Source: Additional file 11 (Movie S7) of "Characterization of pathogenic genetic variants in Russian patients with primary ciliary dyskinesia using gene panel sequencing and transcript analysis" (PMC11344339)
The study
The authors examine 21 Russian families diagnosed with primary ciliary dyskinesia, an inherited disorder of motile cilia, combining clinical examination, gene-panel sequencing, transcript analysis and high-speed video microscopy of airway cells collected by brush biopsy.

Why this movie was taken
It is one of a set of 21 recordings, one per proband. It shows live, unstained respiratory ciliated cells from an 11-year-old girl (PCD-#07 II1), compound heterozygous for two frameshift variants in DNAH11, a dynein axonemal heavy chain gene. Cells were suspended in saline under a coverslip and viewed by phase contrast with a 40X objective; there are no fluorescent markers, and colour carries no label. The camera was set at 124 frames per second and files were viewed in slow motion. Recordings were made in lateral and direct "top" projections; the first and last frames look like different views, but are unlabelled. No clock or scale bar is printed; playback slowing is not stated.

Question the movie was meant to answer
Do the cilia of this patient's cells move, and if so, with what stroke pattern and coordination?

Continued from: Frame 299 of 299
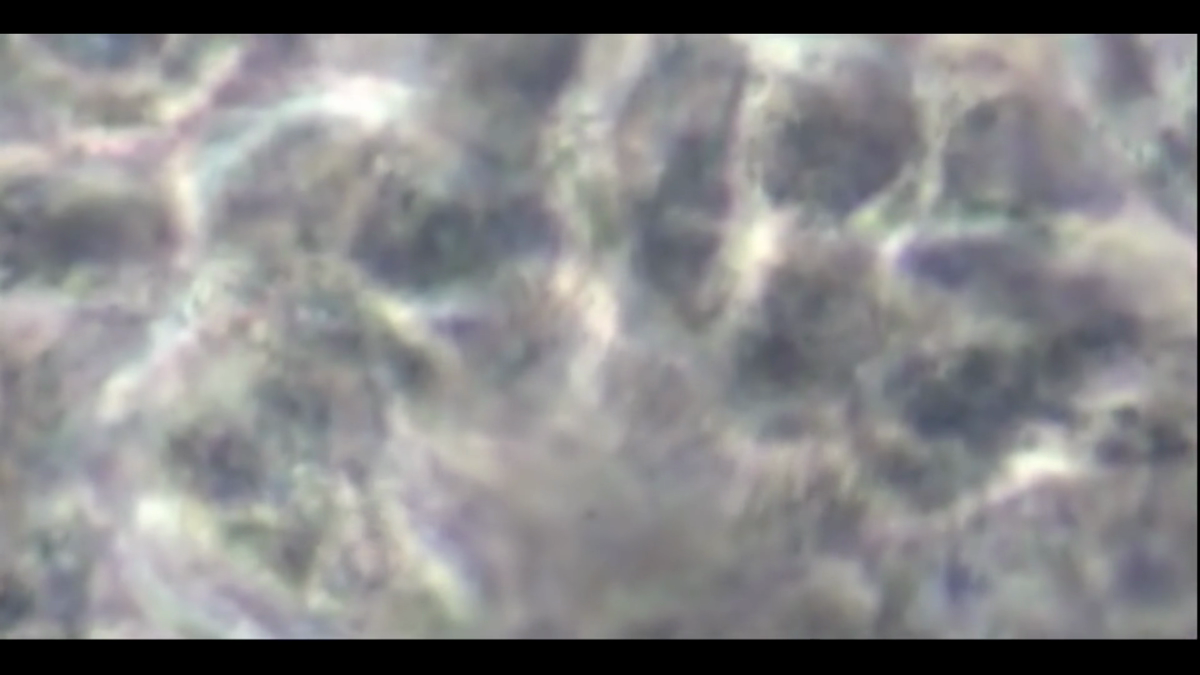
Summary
Airway multiciliated cells normally clear mucus when axonemal dyneins slide microtubule doublets, producing bends that neighbouring cilia coordinate. This girl's cells built a dense ciliary fringe of fairly even length (frame 1), so gross ciliogenesis is preserved. From frames 1 to 150, in profile, the fringe beats steadily but unevenly. Farthest from the attached clump, tufts arch over at the tip and straighten about every ten frames, with tips swinging roughly a quarter of the visible cilium length. Next to the clump the cilia stay nearly upright, tremble by less than a tenth of their length and cycle about every six frames; beyond it they move by about a tenth, with cycles near eight and six frames. Remaining inner arms and DNAH11-independent outer arms probably drive this. Cells, clump, strand and saline specks drift together, and no directed transport is evident beyond that drift.

At frame 151 the recording cuts to packed cells, probably seen from above. Through frame 299 patches of cilia at the edges of a gap keep beating with small movements, two to three times stronger than the flicker of static cells, the rim cycling about every seven frames. If each file frame is one camera frame at 124 per second, ten, seven and six frames mean about 12, 18 and 20 beats per second; the source does not state this.

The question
The movie answers partly. The cilia move, in both views and throughout. The pattern is mixed: one stretch makes a wide, bending stroke, while others make a small, quicker, mostly upright beat that resembles the stiff or rapid, ineffective motion of other DNAH11 patients (PMC7690114). Power and recovery phases could not be separated, and no healthy cells are shown for comparison. Coordination is local only: tufts about one cilium's length apart keep phase, but neighbouring stretches run at rates differing by about 1.6-fold, so no single wave spans the fringe. The top view shows no clear gyration or shared sweep, but its strokes are too small to settle stroke plane or cell alignment. Arrest is excluded for the beating stretches, not for every cell.

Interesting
1. Rate and amplitude change in steps along one sheet: the widest strokes are slow and the smallest are fast. Cells may differ in dynein output or load, or less bending may permit quicker switching. The difference in rate is well supported; tilt or focus could alter apparent amplitude. Map frequency and bend shape cell by cell at several focal depths and a known frame rate, in patient and control cells.

2. Phase locking holds over about one cilium's length but not along the fringe. Fluid coupling may survive the dynein defect yet fail where neighbouring cells' natural rates differ too much. Confidence is moderate. Vary viscosity, test whether locking range changes, and compare basal-foot orientation by electron microscopy.

3. The clump and strand stay attached through frame 150 while cilia beside them beat. They may be mucus that so small a stroke cannot shed, or debris held by the coverslip; the load may itself reduce the stroke. Persistence is clear, the cause uncertain. Stain for mucins, film before and after washing, and track beads in a deeper chamber.

